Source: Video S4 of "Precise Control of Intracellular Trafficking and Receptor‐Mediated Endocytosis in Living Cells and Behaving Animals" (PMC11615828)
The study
The authors build a tool meant to link chosen vesicles or granules to the cytoskeleton on demand. One half of a dimerizing pair (FKBP) is put on a vesicle marker and the other (FRB) on a microtubule-binding protein; rapamycin makes the halves bind. They test what this does to trafficking.

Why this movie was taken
It applies the same test to eight markers in COS7 cells. EMTB-CFP-FRB (blue/cyan) labels microtubules; mNeon-FKBP ("NF", green) labels the marker. Left half, top to bottom: Rab5b (endosomes), PCM1F2 (centriolar satellites), Pex (peroxisomes), LAMP1 (lysosomes). Right half: TGN38 (post-Golgi vesicles), VAMP2 (synaptic vesicle protein), Rab11a (recycling endosomes), Rab37 (exocytic vesicles). Each set has three panels: whole cell with a white box, the boxed area enlarged (green only), and tracked paths, coloured by mean speed, on black. Cells get 100 nM rapamycin; the moment of addition is not given in the caption. Frames every 2.5 s, clock 0 to 180 s. Scale bar 10 µm.

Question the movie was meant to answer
Does rapamycin change the movement or distribution of each marker, how soon, and is it alike across markers?

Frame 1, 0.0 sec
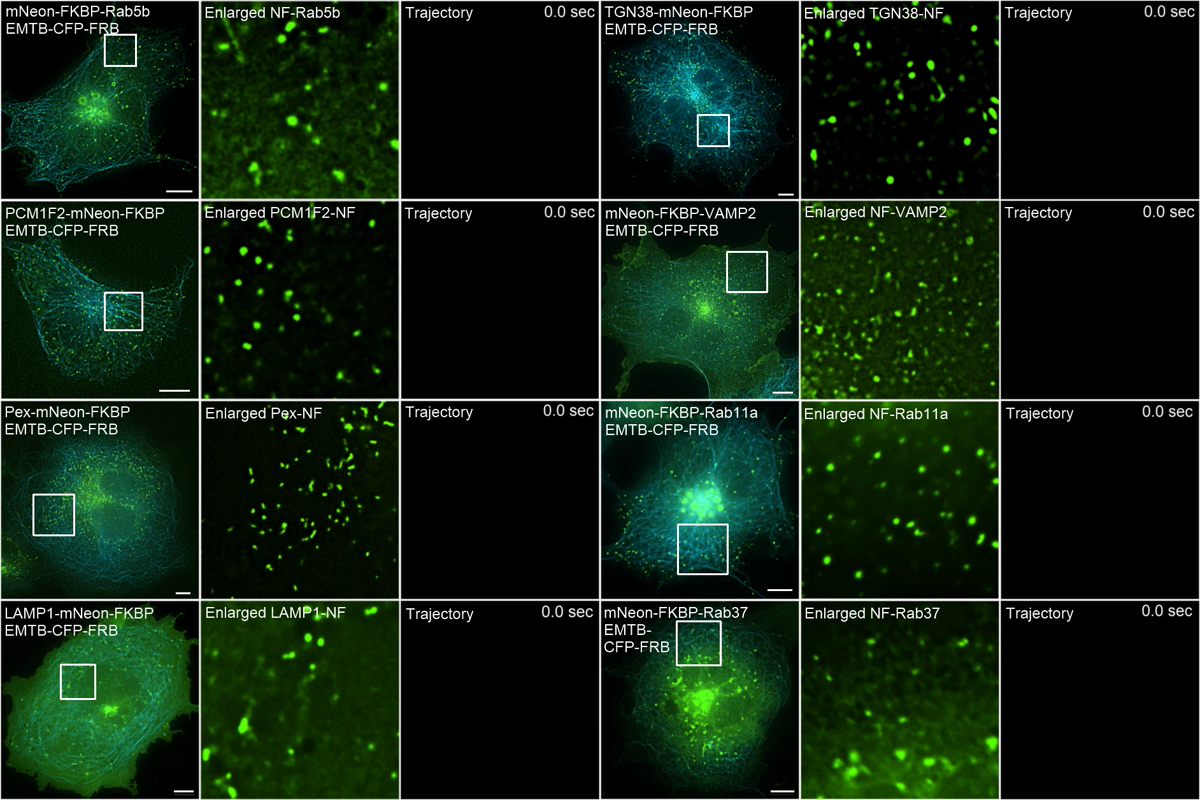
These COS7 cells move their cargo along a microtubule array, which the EMTB probe shows as filaments running through the cytoplasm to the periphery. In mammalian cells generally, dynein carries cargo toward the centrosome and kinesins carry it outward; most organelles alternate short runs with pauses or confined jiggling. EMTB is the microtubule-binding part of ensconsin and not a motor, so when rapamycin joins FKBP on a cargo to FRB on the lattice, it should act as a passive anchor. The experiment asks whether many such bonds can hold cargo against motors and diffusion.

At time zero each compartment looks discrete and scattered. Rab5b, Rab11a and Rab37 concentrate beside the nucleus, probably around the centrosome and Golgi, with separate carriers farther out. VAMP2 forms fine puncta and also outlines the cell edge, as expected of a v-SNARE that reaches the plasma membrane by exocytosis. Peroxisomes are dots and short rods, and PCM1F2 marks compact satellites, which are protein granules without a membrane. Rab5b, Rab37, LAMP1 and VAMP2 also give a diffuse haze, so some marker lies outside resolved vesicles; for the Rabs this probably includes a cytosolic pool, and Rab37's haze already has a faint meshed texture. Few cargoes look lined up along filaments, but one frame cannot reveal mobility, and the tracks are still empty.

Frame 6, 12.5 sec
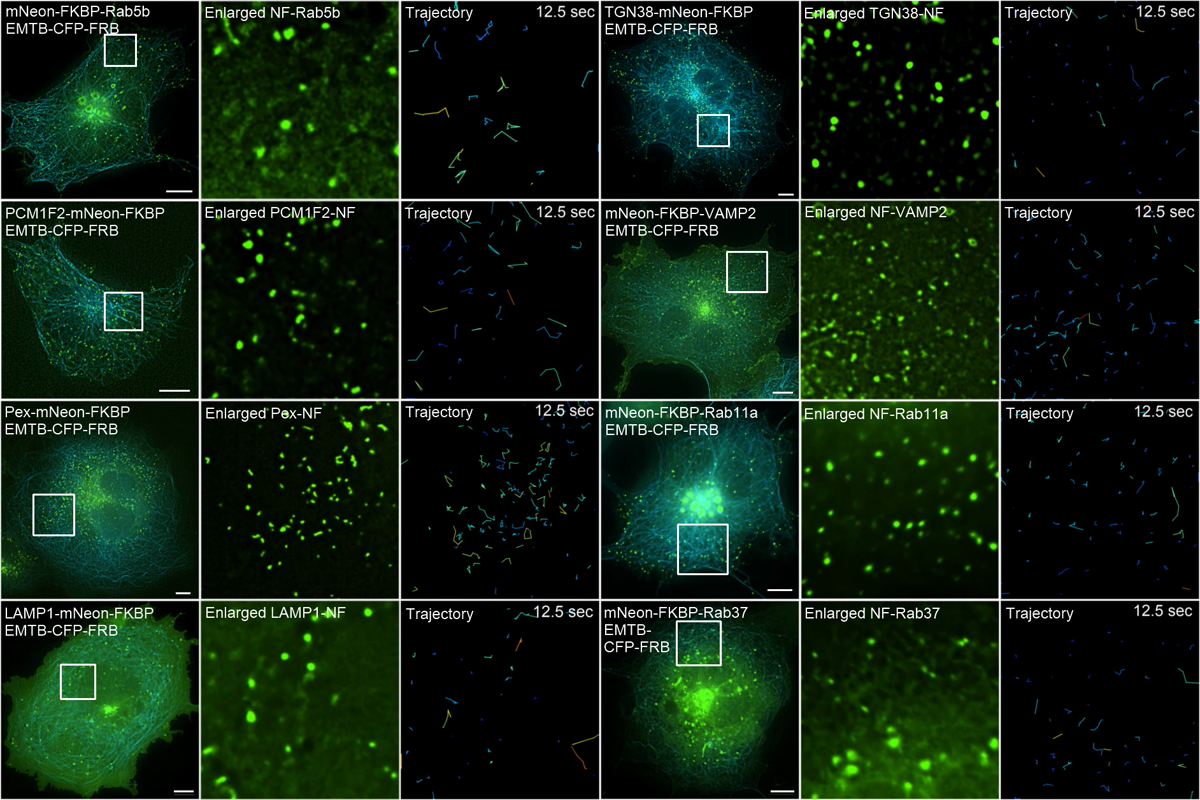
All eight cargo types are still mobile, and the cells show the usual mix of confined jiggling and occasional directed runs. Most tracks have stayed short over 12.5 s, which fits cargo held by crowding, tethers or opposing motors. A minority travel farther: a LAMP1 carrier makes a fast, sharply bent run, a Rab11a carrier extends a long path, and a few PCM1F2 satellites move in straight steps while their neighbours barely shift. Such runs are probably motor-driven, since diffusion rarely carries large granules so far in one direction. Several Rab5b endosomes double back, as expected if dynein and kinesin alternate, although a switch between crossing microtubules would look similar.

Peroxisomes are the liveliest of the set. Their typical step is about 0.4 µm per 2.5 s, against 0.1 to 0.2 µm for the other markers, but the steps fold back, so the paths stay local. Their tracks look short partly because their enlarged field spans about 30 µm, more than twice that of Rab5b or PCM1F2. No marker has redistributed or collected along filaments, so general anchoring is not evident. This looks like baseline traffic, but the timing of rapamycin is unknown.

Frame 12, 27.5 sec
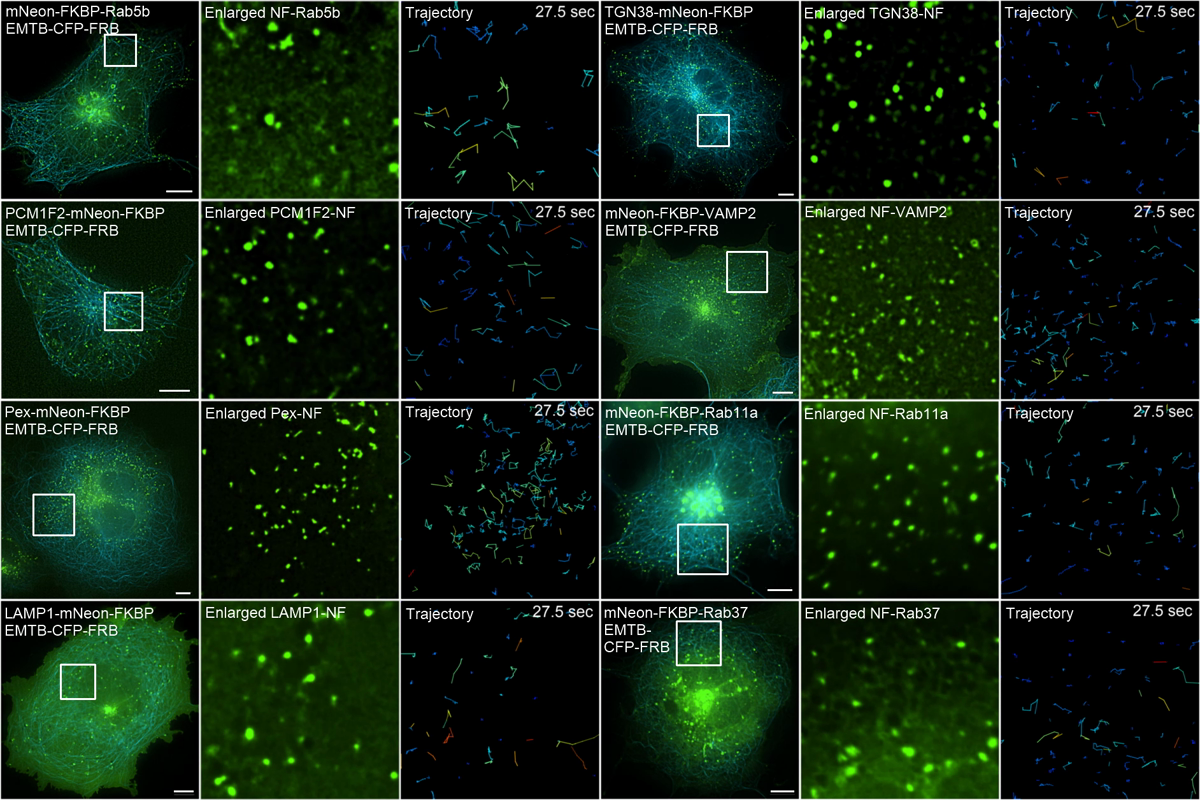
Cargo in all eight sets keeps moving in the same mixed way, so the motors still seem free to work and no anchoring is evident yet. New fast tracks appear among TGN38, LAMP1 and Rab37 carriers and PCM1F2 satellites, while most neighbours add only short, folded steps. Rab5b endosomes still zigzag, one making a sharp W-shaped path. Two Rab5b endosomes also come close together, possibly docking; Rab5 promotes early endosome fusion in other work, but their signals may simply overlap here.

One PCM1F2 satellite traces an almost closed loop, which cannot be a run along one straight microtubule. It may have switched filaments or drifted with the cytoplasm. The shortest, fastest tracks need caution, because at 2.5 s sampling neighbouring particles can be mislinked.

Peroxisomes mostly extend their tangled local paths. The maps fill because old tracks remain, so denser maps do not mean more transport. No marker has spread along the microtubules, so any rapamycin effect is not yet visible.

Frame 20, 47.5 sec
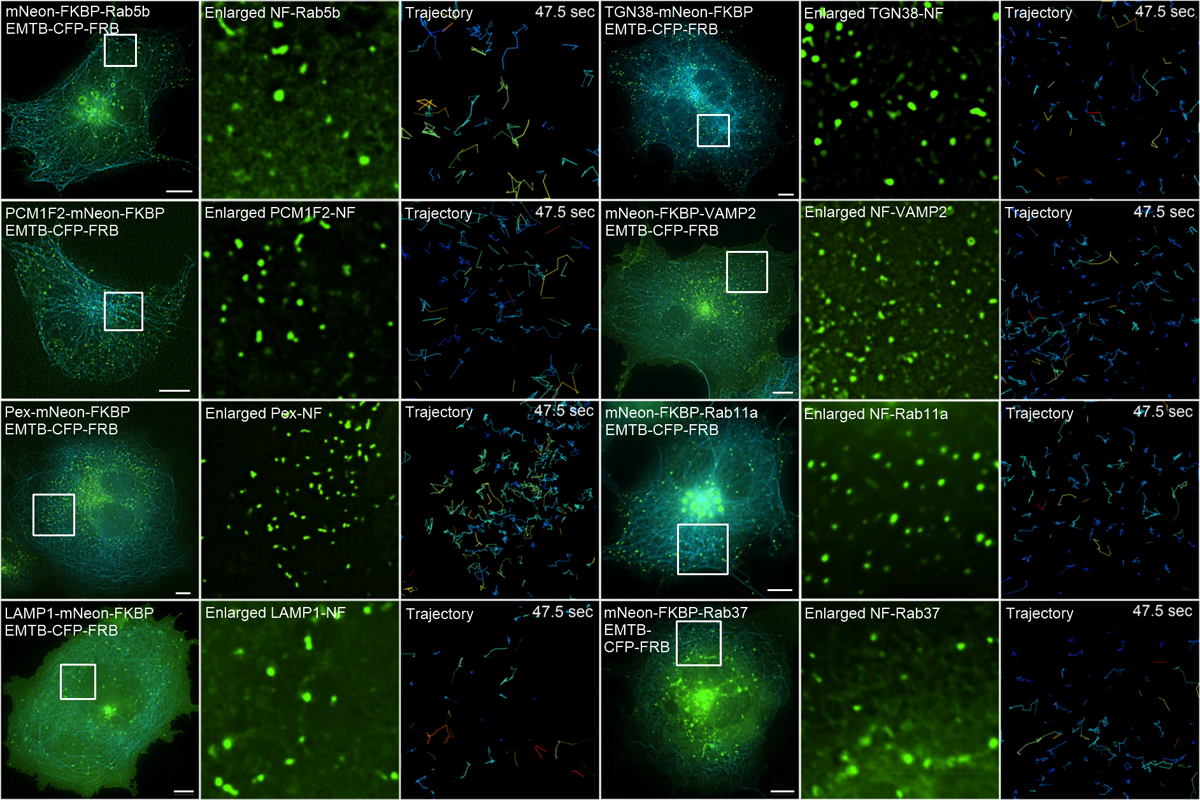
Motors still appear free to move cargo in all eight sets, with no general slowdown by 47.5 s. One PCM1F2 satellite extends a long, stepwise bent run, while a nearby pair barely shifts. Since that pair was already slow, its stillness is not evidence of rapamycin anchoring.

Two large Rab5b endosomes briefly lengthen and then look compact again, one of them more than once. Opposing motors may be pulling their membrane into short tubules, as early endosomes do in other work, but two endosomes touching and parting would look similar at this resolution. A nearby Rab5b track crisscrosses a small area at high speed, so fast movement need not mean net transport; linking errors could contribute.

Rab37 carriers add longer paths mainly on the side toward the cell body, where they are most abundant. Peroxisomes keep wandering locally. No marker has taken on the filament pattern, so broad capture by EMTB is still not visible.

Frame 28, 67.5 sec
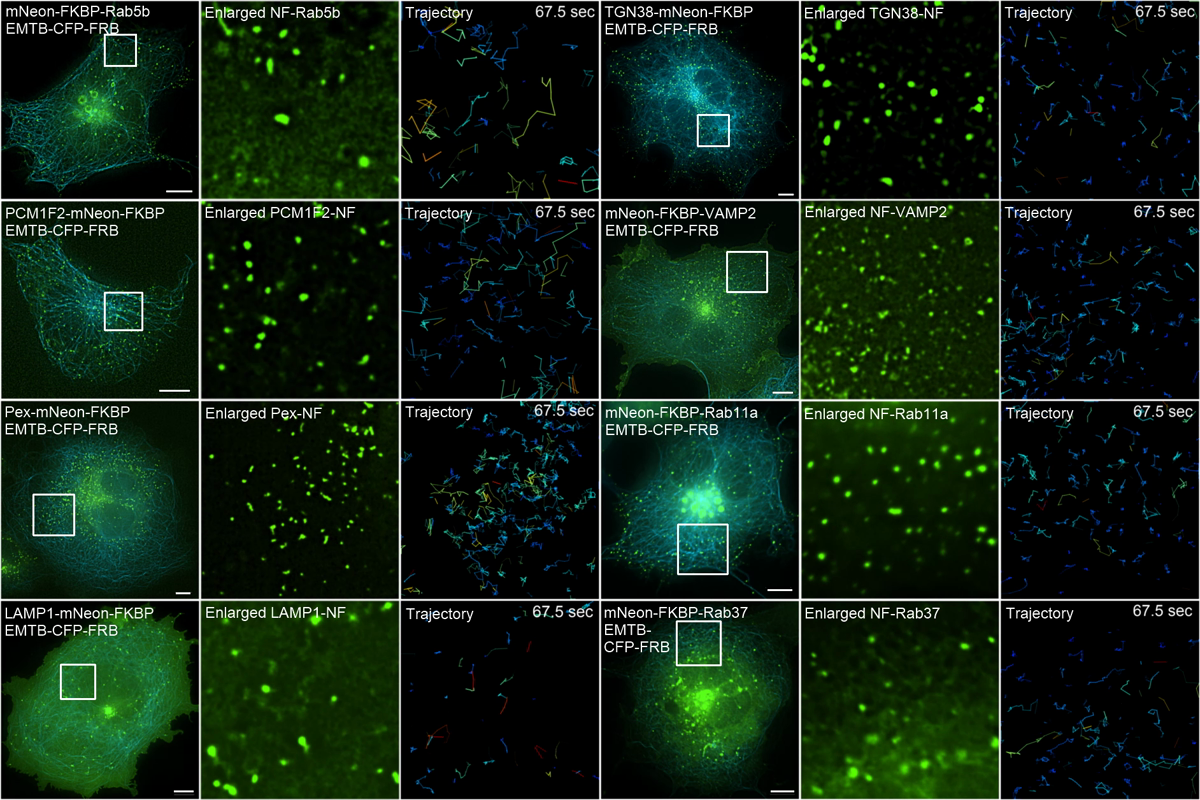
Motors still carry cargo in every set, and capture on the EMTB lattice remains undetectable at 67.5 s. The clearest case is a large Rab5b endosome that shifts only slightly until 57.5 s, then jumps about 1.8 µm toward the cell interior within one 2.5 s interval, roughly 0.7 µm/s, which is a motor-like speed. It arrives stretched into a two-lobed body and stays elongated from 60 to 67.5 s. Motors pulling its membrane could do this, or a second endosome could be pressed against it. Another Rab5b endosome extends a long, sharply turned path, and a third adds a fast V-shaped one.

A few PCM1F2 satellites that had overlapped or lain close together now form a short row and hold it for several frames. They may share a microtubule, but with satellites this crowded a chance alignment is just as likely, and other satellites still take long steps. Peroxisomes keep wandering locally, and LAMP1 lysosomes still make brief, fast runs.

Several LAMP1 tracks have now faded or gone, so the maps keep only recent history, and a sparser map would not by itself mean that cargo has stopped.

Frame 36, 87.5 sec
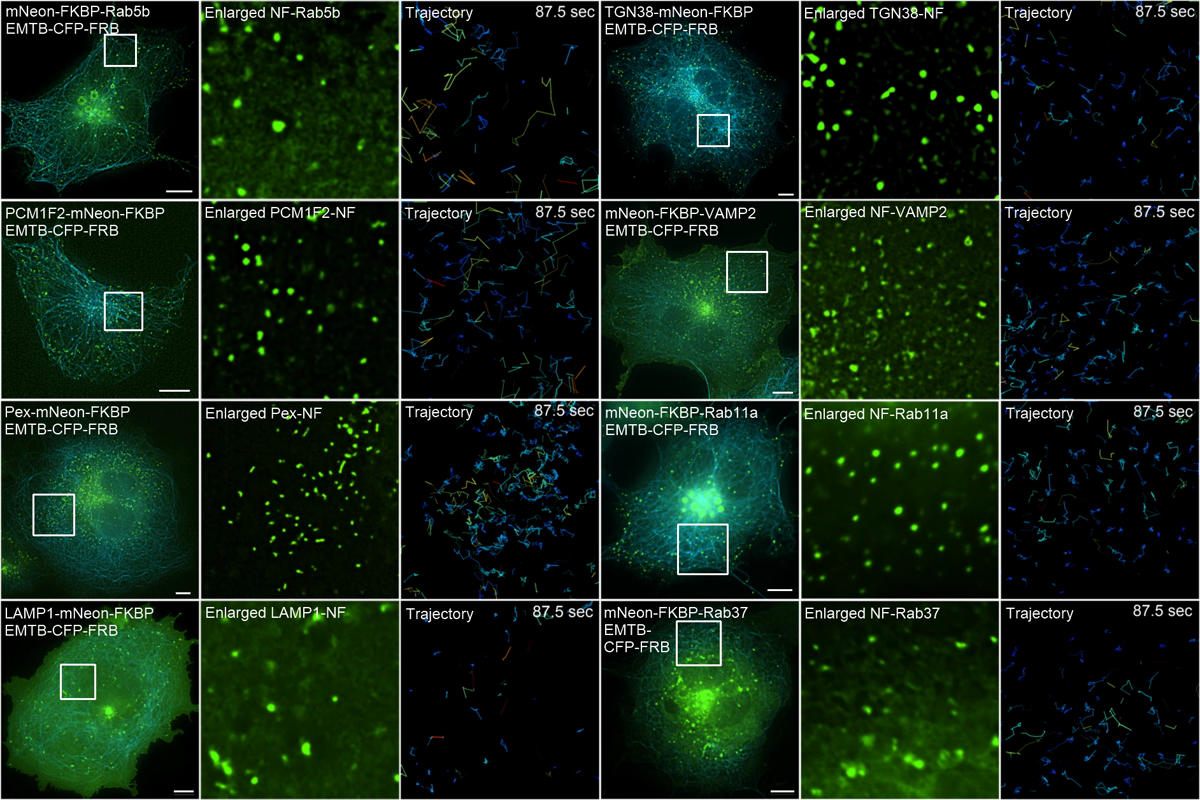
Motors still move cargo in all eight sets at 87.5 s, and no marker has become clearly more confined. TGN38 and Rab11a are a useful check, because their maps now show mostly short, slow paths. Even so, only about 40% of their puncta are still within 0.25 µm of a punctum's position 10 s earlier, as at the start, so the thinner maps reflect fading of old tracks rather than capture. LAMP1 may be settling slightly, but its tracks are too few to say. No marker's puncta have gathered along filaments.

The PCM1F2 row has not lasted: it loosened within about 10 s as its satellites separated. That weakens the idea that they were held on a shared microtubule and favours chance alignment. New fast satellite tracks also appear, arguing against general capture of this cargo. The large Rab5b endosome returns from elongated to compact by about 72.5 s, with only a brief irregular outline and little net travel afterwards, so its elongation was again reversible.

Peroxisomes continue their local wandering.

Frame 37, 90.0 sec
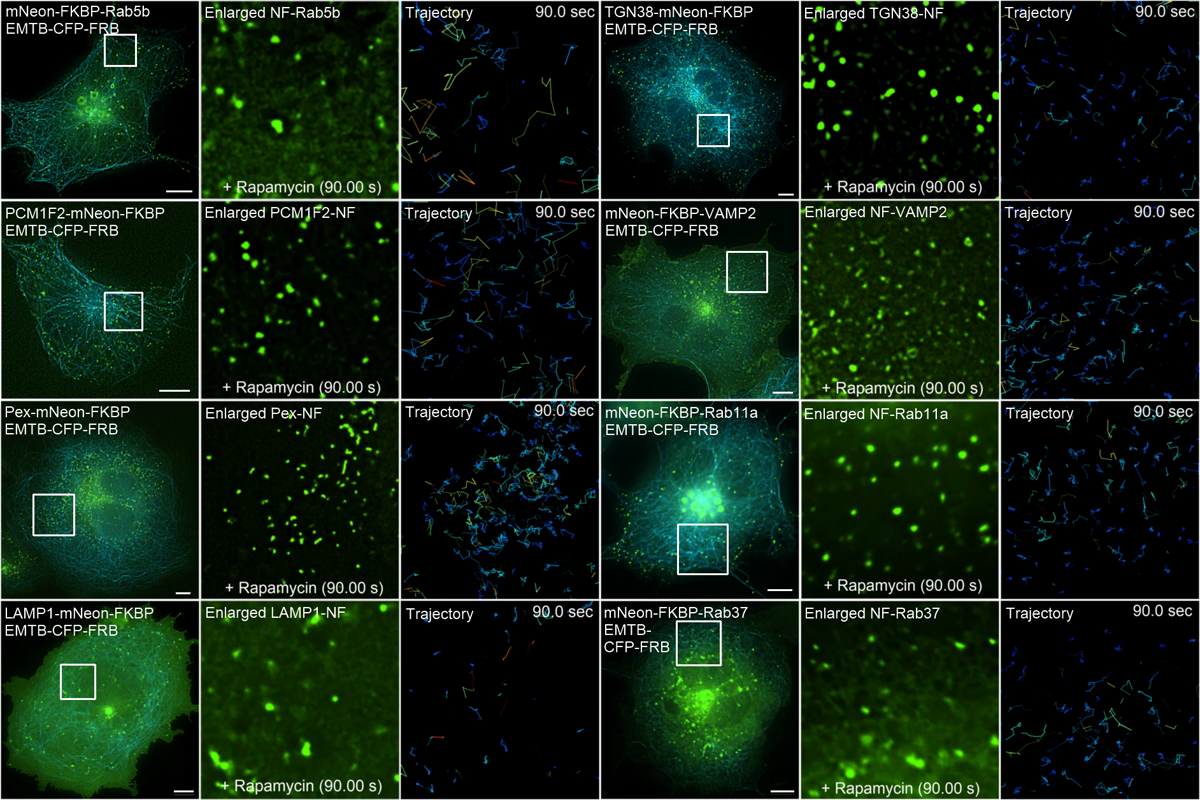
Rapamycin is marked as added at 90.0 s, so everything up to now was the cells' normal traffic and this frame gives the starting point for the test. The cargo has not yet visibly responded. Most Rab11a carriers shift only about 0.1 µm in this 2.5 s step, VAMP2 remains in scattered puncta and small rings, and no marker has taken on the filament pattern. The large Rab5b endosome again turns from compact to lobed, so that change also belongs to its baseline behaviour.

Small single steps do not mean a static baseline. Over 10 s before the drug, only about a quarter to a half of the puncta in most sets, and about a tenth of peroxisomes, are matched by a punctum within 0.25 µm of the old position. LAMP1 and TGN38 are the steadiest, so their arrest needs the most care, but every marker has enough motion to lose.

Rapamycin must now enter the cell and bridge FKBP to FRB. In other cells, such dimerization takes seconds to minutes, and cargo must probably also meet a microtubule to be caught.

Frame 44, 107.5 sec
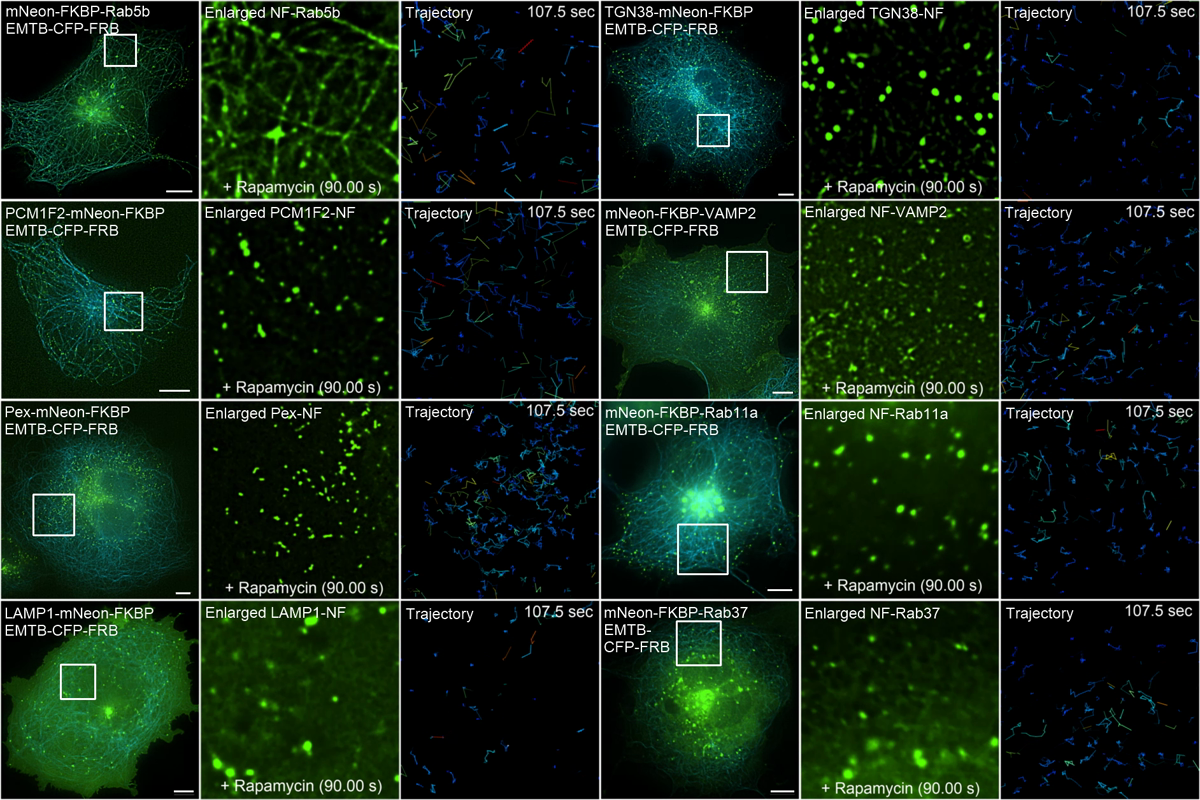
Most of the cargo is being caught within 5 to 20 s of rapamycin, and Rab5b shows where. Faint lines appear in its panel by 95 s, and by 100 s the haze between endosomes has given way to a filament network on the EMTB pattern. Such speed suggests that rapamycin first captures the mobile Rab5b pool, probably cytosolic Rab5b plus tiny vesicles; Rabs cycle between membrane and cytosol with the help of GDI (PMC2043495). The large endosome also stops travelling by 97.5 s and holds an angular, star-like outline where filaments meet, as if tethered at several points.

Discrete vesicles stop as well. TGN38 carriers freeze almost at once: from 92.5 s more than 80% of puncta keep their place over 10 s, against about 40% before, and many dim carriers become short, fixed streaks. VAMP2 puncta follow from about 97.5 s, going from about 30% to 70% in place. Peroxisome steps fall from about 0.4 to 0.15 µm by 100 s. Most PCM1F2 satellites slow too, and two neighbours join at 102.5 s into one body 1 µm long. LAMP1 lysosomes look steadier, though they were slow already.

Rab11a carriers are the exception, moving as freely as before up to about 105 s. Rab37 changes little. Older fast tracks still on the maps are left over from before the drug.

